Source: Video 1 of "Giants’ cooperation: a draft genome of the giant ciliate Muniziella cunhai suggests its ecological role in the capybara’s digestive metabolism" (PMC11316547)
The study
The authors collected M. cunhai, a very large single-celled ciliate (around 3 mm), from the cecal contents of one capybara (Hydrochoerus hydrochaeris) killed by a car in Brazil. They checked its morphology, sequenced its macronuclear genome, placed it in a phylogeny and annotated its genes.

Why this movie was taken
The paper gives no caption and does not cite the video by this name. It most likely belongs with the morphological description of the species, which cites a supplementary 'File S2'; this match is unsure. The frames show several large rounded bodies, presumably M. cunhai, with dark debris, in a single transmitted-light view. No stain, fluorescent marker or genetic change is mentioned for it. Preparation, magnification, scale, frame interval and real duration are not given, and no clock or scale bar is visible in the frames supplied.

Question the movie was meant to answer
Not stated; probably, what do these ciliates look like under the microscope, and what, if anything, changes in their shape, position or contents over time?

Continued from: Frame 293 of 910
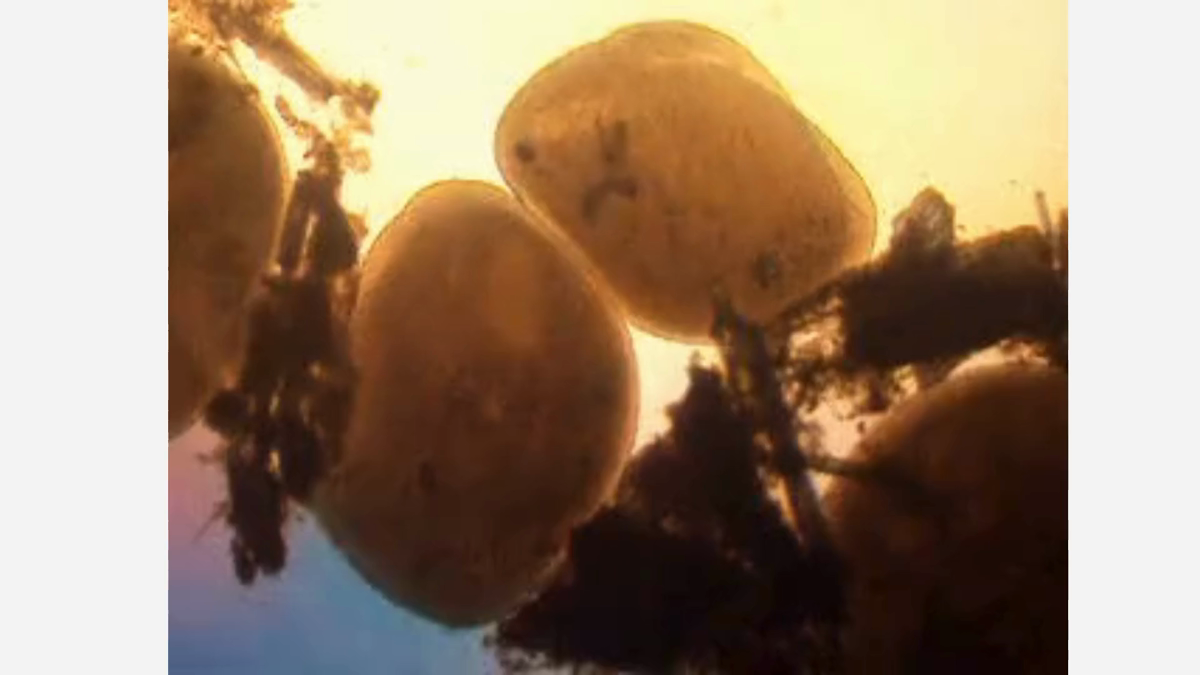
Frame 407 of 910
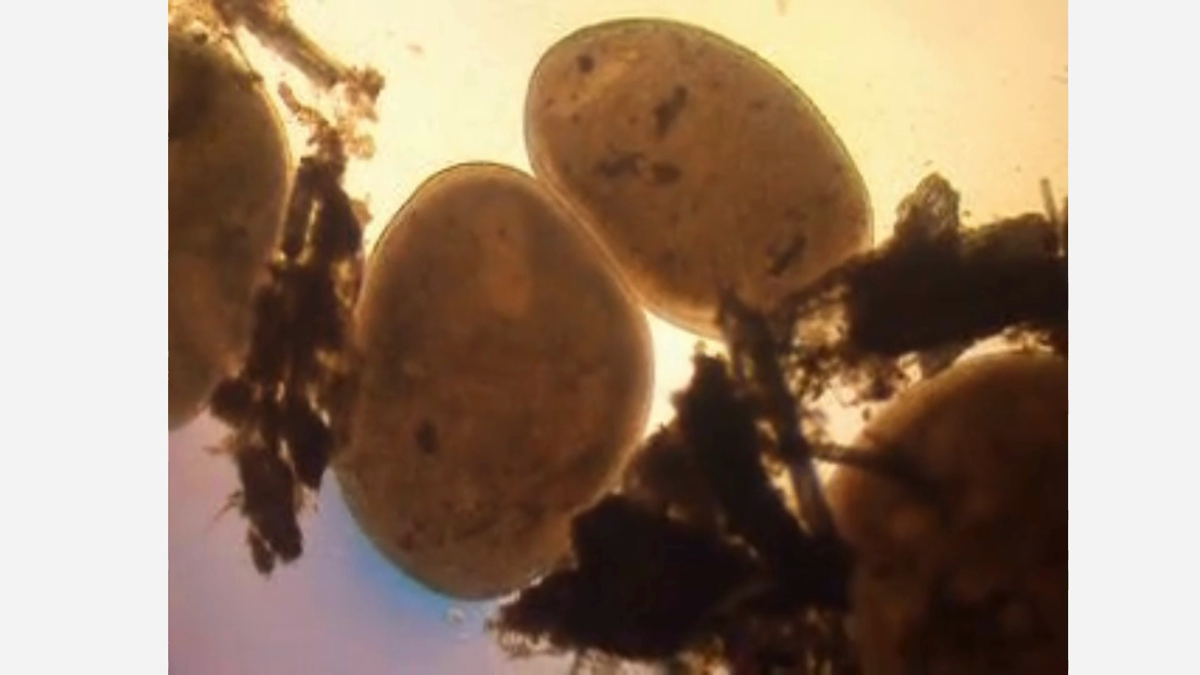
The upper cell keeps turning, and its beating ciliature now shows. The crescent on its free side rises quickly into a blunt cone, tallest around frame 306, then sinks and is gone well before the end. The knob seen earlier beside the lower cell could be the same ridge or oral lip, carried about half a turn; a cone that pushes out and retracts remains possible.

The two central inclusions close into a Y, then open into three pieces, while they and the dark spot move away from the lower cell. Fine granules and the contour at the cone's base move the other way, so two faces are crossing and the roll need not have reversed.

The margin of the upper cell carries regular teeth, spaced at about 4% of the cell's length, that step along it by close to half a spacing between frames two apart. Ridges fixed to the cortex would not travel so fast. Metachronal waves of beating cilia, known from *Paramecium* [PMC8964087], fit best. Individual cilia are not resolved.

The lower cell's margin shows a weaker version. Its dark inclusion reaches the flank away from the upper cell and stays there, while that cell swings back a little toward the fibres it had left.

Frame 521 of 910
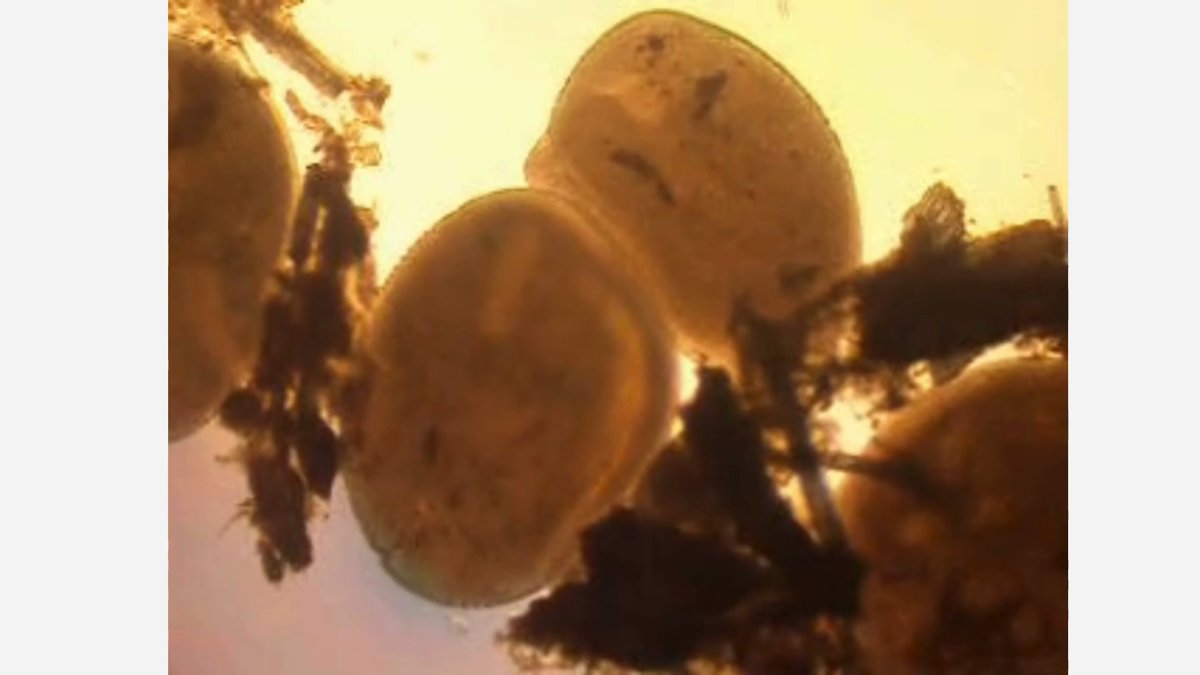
The upper cell is still rolling in one direction, because a cortical knob reappears beside the lower cell. Its margin there starts to indent late in the interval and then rises quickly into a lip, while its long axis becomes more upright. The order of events argues against a reversed roll: the dark spot swings farthest from the lower cell just before the knob rises, as it did before the first knob, and the spot had reached the lower cell's side just before the cone. One persistent ridge or oral lip carried round once is therefore likelier than repeated protrusion. The separated lower inclusions close into one oblique bar, through a new viewing angle or cytoplasmic flow.

The lower cell now shows a similar change. A pale band and second contour emerge along its side facing the upper cell and gradually widen, opposite the flank where such a band appeared earlier. Its dark inclusion, at the edge of its swing on the other flank, stops and begins to come back. Both fit a slow roll carrying its own ridge halfway round. Its pale streak narrows and tilts. The teeth along its margin also travel, as the upper cell's did, so its cilia are probably beating in waves.

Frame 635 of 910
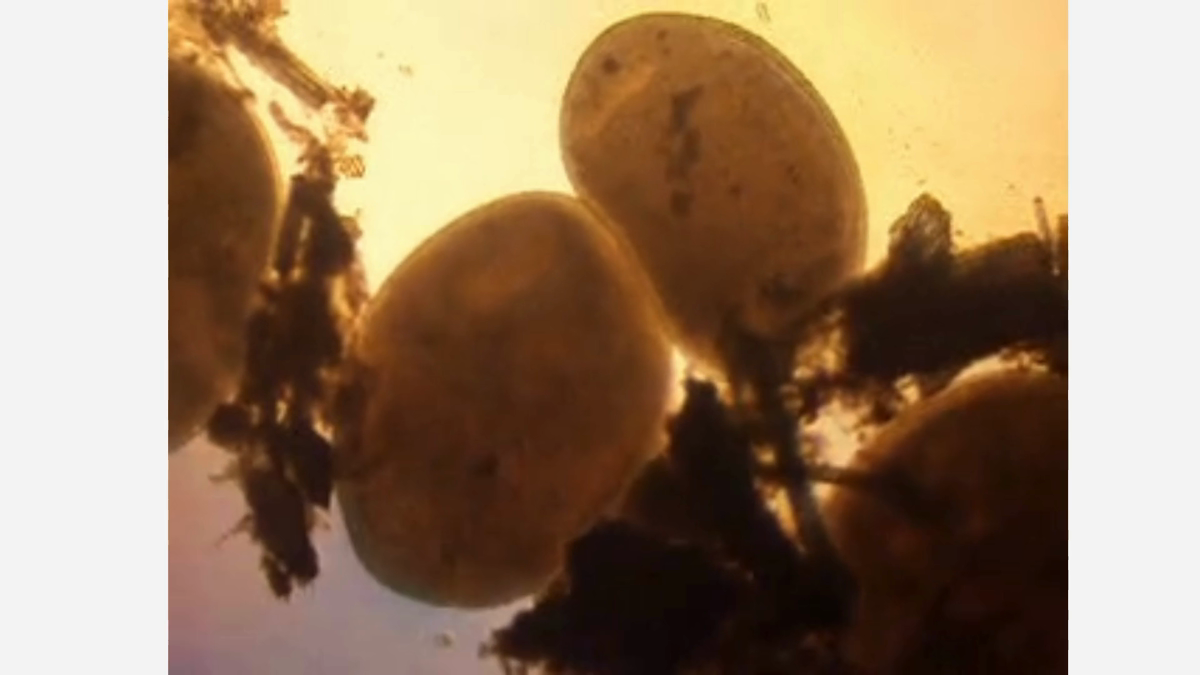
Both whole cells are rolling, and the surface relief seen before on each turns out of profile. In the upper cell, the knob beside its neighbour stays prominent at first, then thins to a crescent and is gone well before the end, leaving a smooth margin. Meanwhile the dark spot near the free end moves toward that side as the oblique bar moves away from it, lining up below the upper arm as an upright chain. Opposite shifts fit inclusions near opposite faces of a turning, translucent cell; cytoplasmic flow could help.

The lower cell's pale band and second contour narrow gradually and vanish later, so the earlier bulge was more likely a ridge in profile than lasting cortical growth. Its streak tilts and broadens into a diffuse patch, and its dark inclusion crosses steadily back toward the upper cell, by about a quarter of the cell's width.

Teeth again travel along the free margin of the upper cell, and less clearly along the lower cell's, stepping by a large part of their spacing between frames two apart. This fits waves of ciliary beating, which probably drive the rolls. Despite this activity, neither cell swims free, perhaps because contact and plant fibres hold them.

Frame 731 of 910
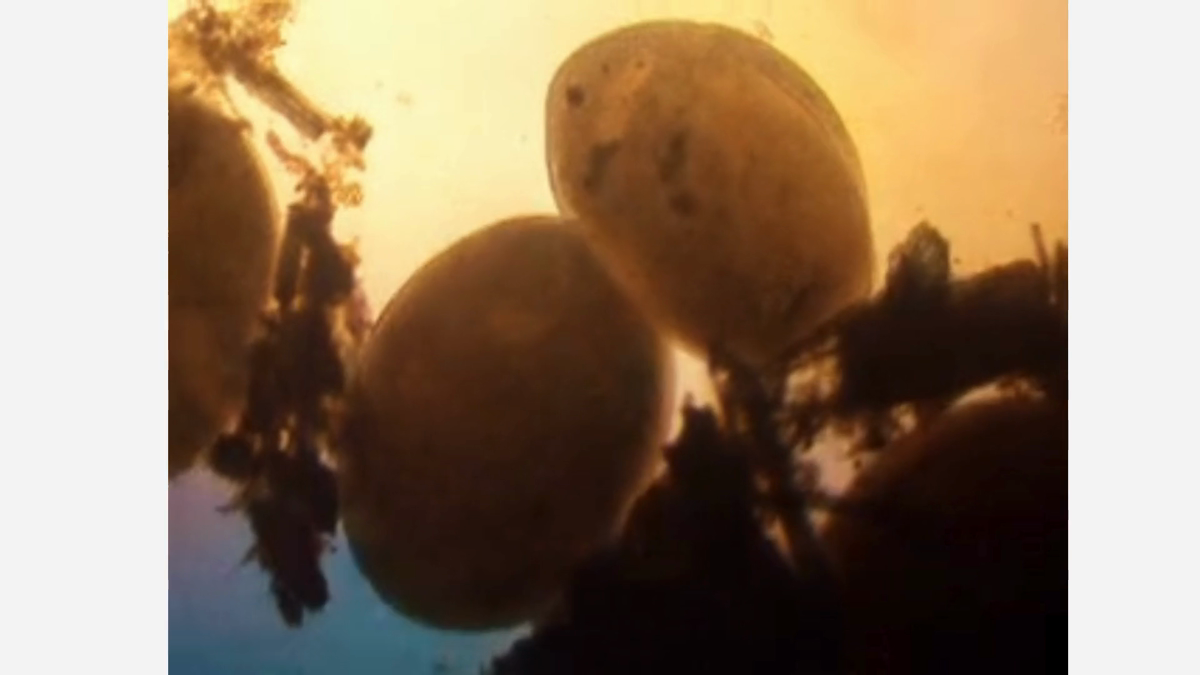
The upper cell has probably now gone round more than once in a single direction. Its dark spot and pale streak move gradually toward the lower cell while a pale crescent and second contour return on its free side, repeating the sequence seen before the earlier cone, after another knob had vanished beside the neighbour. The two knobs stood tallest about 470 frames apart, which is then the length of one revolution, and the ridge or oral lip is a permanent part of the cortex.

The upright chain of inclusions also divides early: its upper arm travels toward the lower cell, while the remaining pieces stay nearly central. They probably lie at different depths, although streaming could separate them too.

The lower cell keeps turning as well. Its dark inclusion slides on toward the flank beside the upper cell and the lower fibres, by about a quarter of the cell's width, before the light dims. Having crossed one way and now back, it moves as a mark in a cell rolling more slowly than its neighbour would. Ciliary beating remains the likely motor for both.

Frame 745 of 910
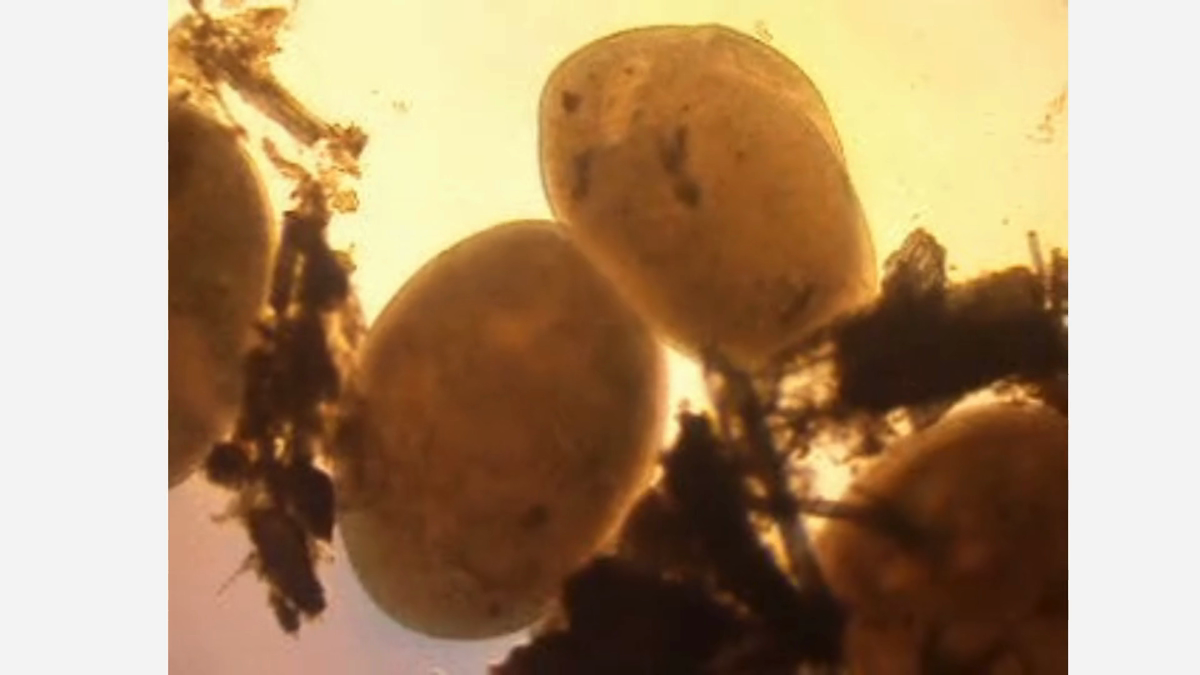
The upper cell continues its slow roll, and its inclusions again separate by depth. The arm nearest the lower cell slides a little further toward that cell's side and narrows, as it would near the edge of a turning body. The central pieces lag or shift slightly the other way and line up into a nearly continuous streak. Food particles lying at different depths would do this, though slow cytoplasmic flow cannot be excluded.

On the free side, the crescent looks broader and the margin flattens below a slight shoulder. The returning light exaggerates the crescent, but the altered outline suggests that the cortical ridge or oral lip is still moving into profile. If the full-turn idea is right, a blunt cone should follow.

The lower cell shows no clear movement of its own. Its pale streak and dark inclusions, including one toward the lower pole, reappear with the light, so they were hidden rather than expelled. All visible margins remain intact.

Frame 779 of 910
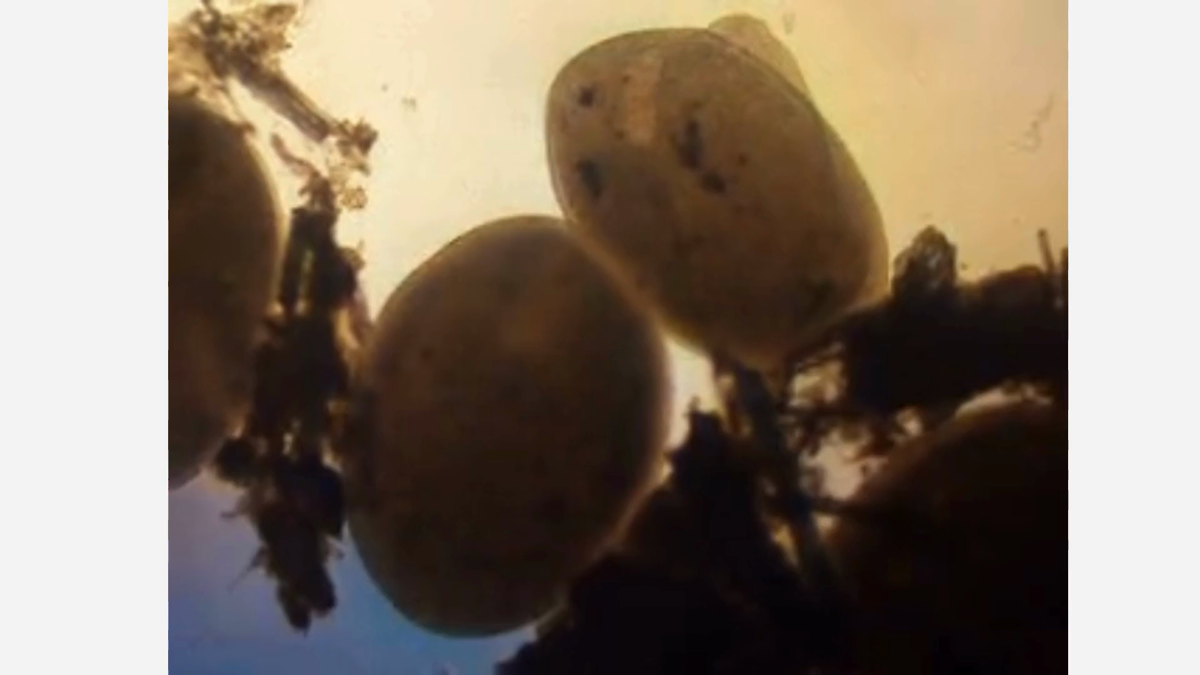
The upper cell's roll now brings its cortical projection into profile again, as the full-turn idea predicted. A slight bump near the free end rises steadily into a blunt, pale cone on the free side, while the body's own dark contour stays unbroken across its base. The cone transmits more light than the body, so it is probably thin or poor in granules: a permanent ridge or oral lip rather than a bulge of food-filled endoplasm. Rhythmic protrusion remains possible but less likely, because the same crescent-to-cone sequence recurs with similar inclusion positions.

Allowing for the shared drift, the central pieces move slightly away from the lower cell, the lower one most, and the near-continuous streak breaks apart again. The arm beside the lower cell hardly follows. This fits particles at different depths in a turning cell, with some cytoplasmic flow still possible.

The lower cell shows no clear turn of its own; dimming light hides much of its contents. Cilia remain unresolved.

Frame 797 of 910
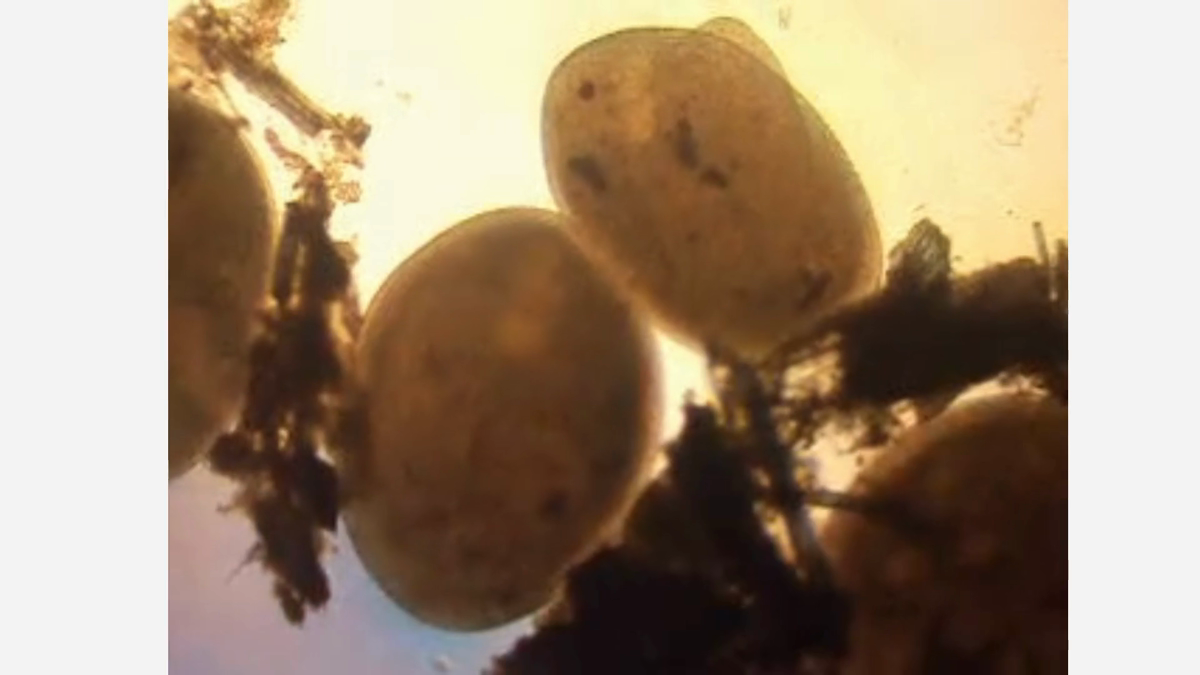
The upper cell's roll now seems to carry its cortical projection past full profile. Measured against the shared drift of cells and fibres, the cone on the free side sinks and becomes rounder, while the body contour across its base stays continuous. The dark spot near the free end and the pale streak shift a little away from the lower cell, and the central pieces hardly move. The earlier cone also sank as that spot moved away from the lower cell, so this start of a second decline supports a permanent ridge or oral lip being carried round. The changes are small, however, and slow retraction could look similar.

The lower cell shows no clear movement of its own. Its dark inclusion near the lower fibres, and granular contents in the partial cell behind them, reappear as the light returns, so they were hidden rather than newly formed. The upper cell's free margin again looks finely beaded, like the travelling teeth seen earlier, so this is probably the ciliary coat, although no travelling wave stands out in these few frames.

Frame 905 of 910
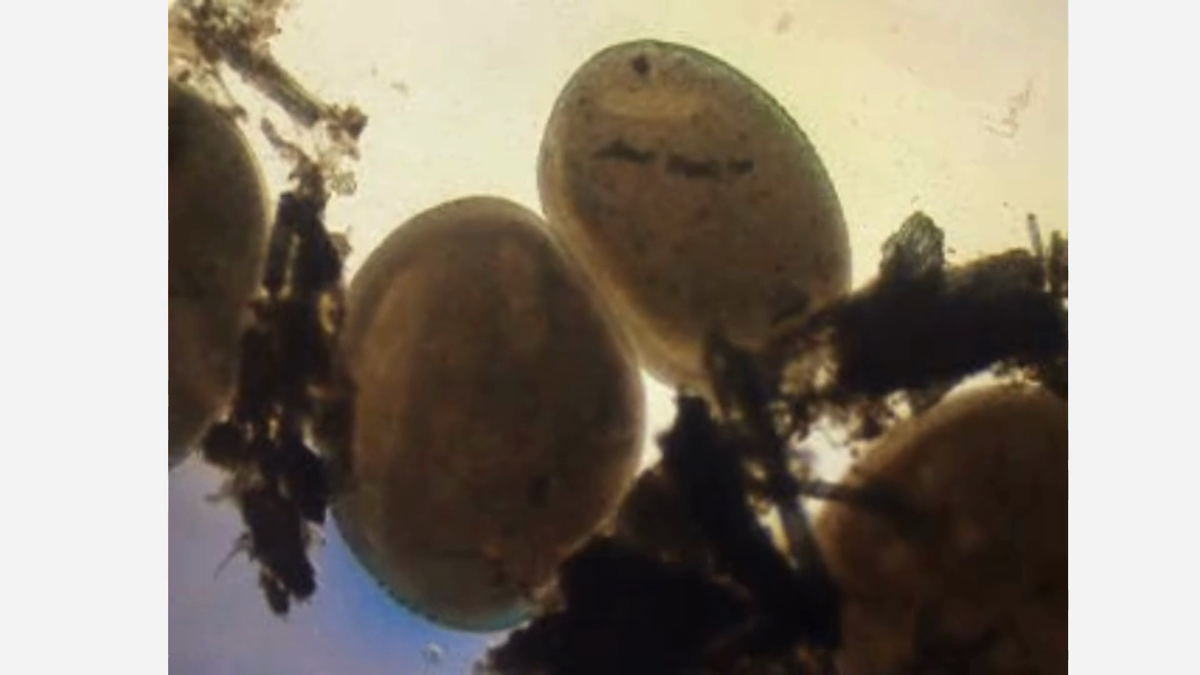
The upper cell completes the decline of its cortical projection, as a second turn predicts. The pale cone sinks quickly into the free-side margin and leaves a smooth egg shape, while the dark spot keeps moving away from the lower cell toward the middle of the free end. The central inclusions then straighten gradually into a row across the cell, and the pale streak above them opens into a broad transverse lens. Rotation with some tilt could produce these views; cytoplasmic flow may help align the particles. A pale band now borders the lower cell, possibly the ridge or oral lip returning there.

The lower cell also develops a pale band and second contour, on its side away from the upper cell, where a similar band appeared around frame 193. Its dark inclusion reaches the edge of its swing beside the upper cell and just starts back, so its slow movement is what a roll predicts. One swing across took about 350 frames, so a full turn takes very roughly 700 to 750; a ridge carried round once is the simplest reading.

Early on, teeth travel along the upper cell's margin again, stepping nearly half a spacing between frames two apart, as waves of beating cilia would.

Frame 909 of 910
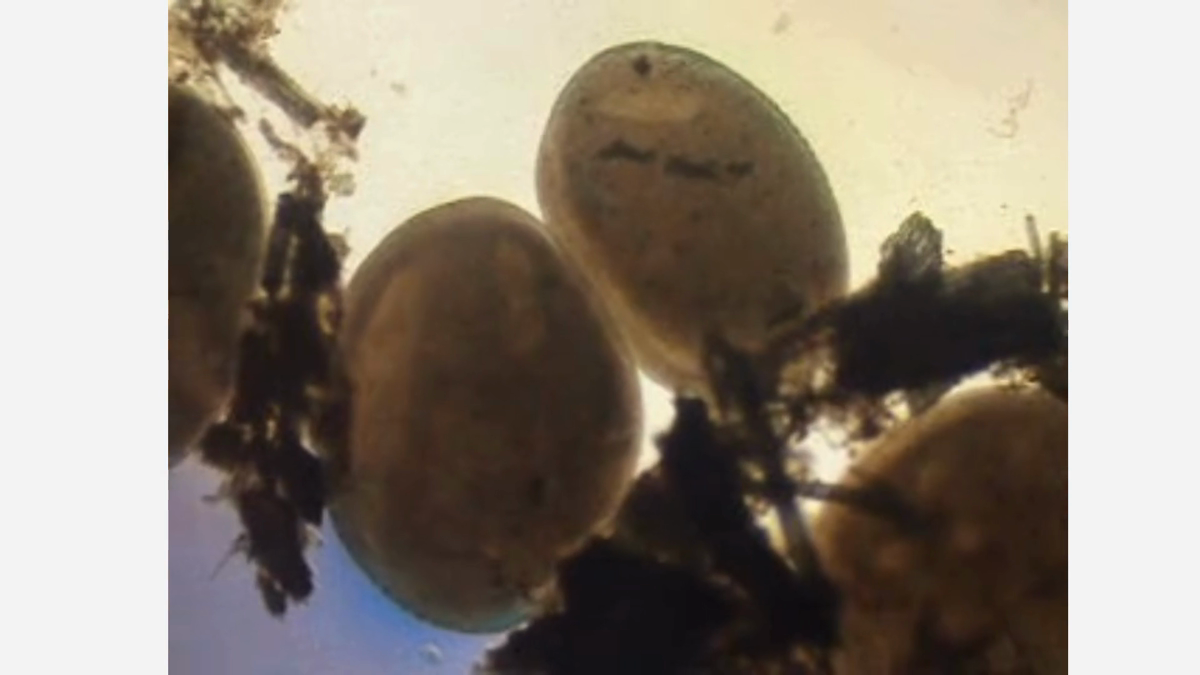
Neither whole cell visibly moves itself or changes shape over these last four frames. The ciliates and plant fibres shift together by the same small amount. Within the upper cell, the dark spot, the pale lens and the row of inclusions keep their places to within the blur. At roughly 470 frames per revolution, the cell would turn only about three degrees here, so this stillness does not mean that the roll has stopped. It does again argue against fast streaming or a sudden cortical contraction.

The lower cell keeps its pale band, second contour and dark inclusion, so the band is not a momentary flicker and fits a ridge held in view by a slow roll. Slightly brighter light makes pale rounded bodies in the partial cell behind the fibres, possibly vacuoles, a little clearer.

The movie ends with all visible margins unbroken and the two whole cells still touching or overlapping. Neither has swum free or divided. Waves of ciliary beating were seen along their margins earlier, but that these waves drive the rolls is inferred, and no single cilium was resolved.

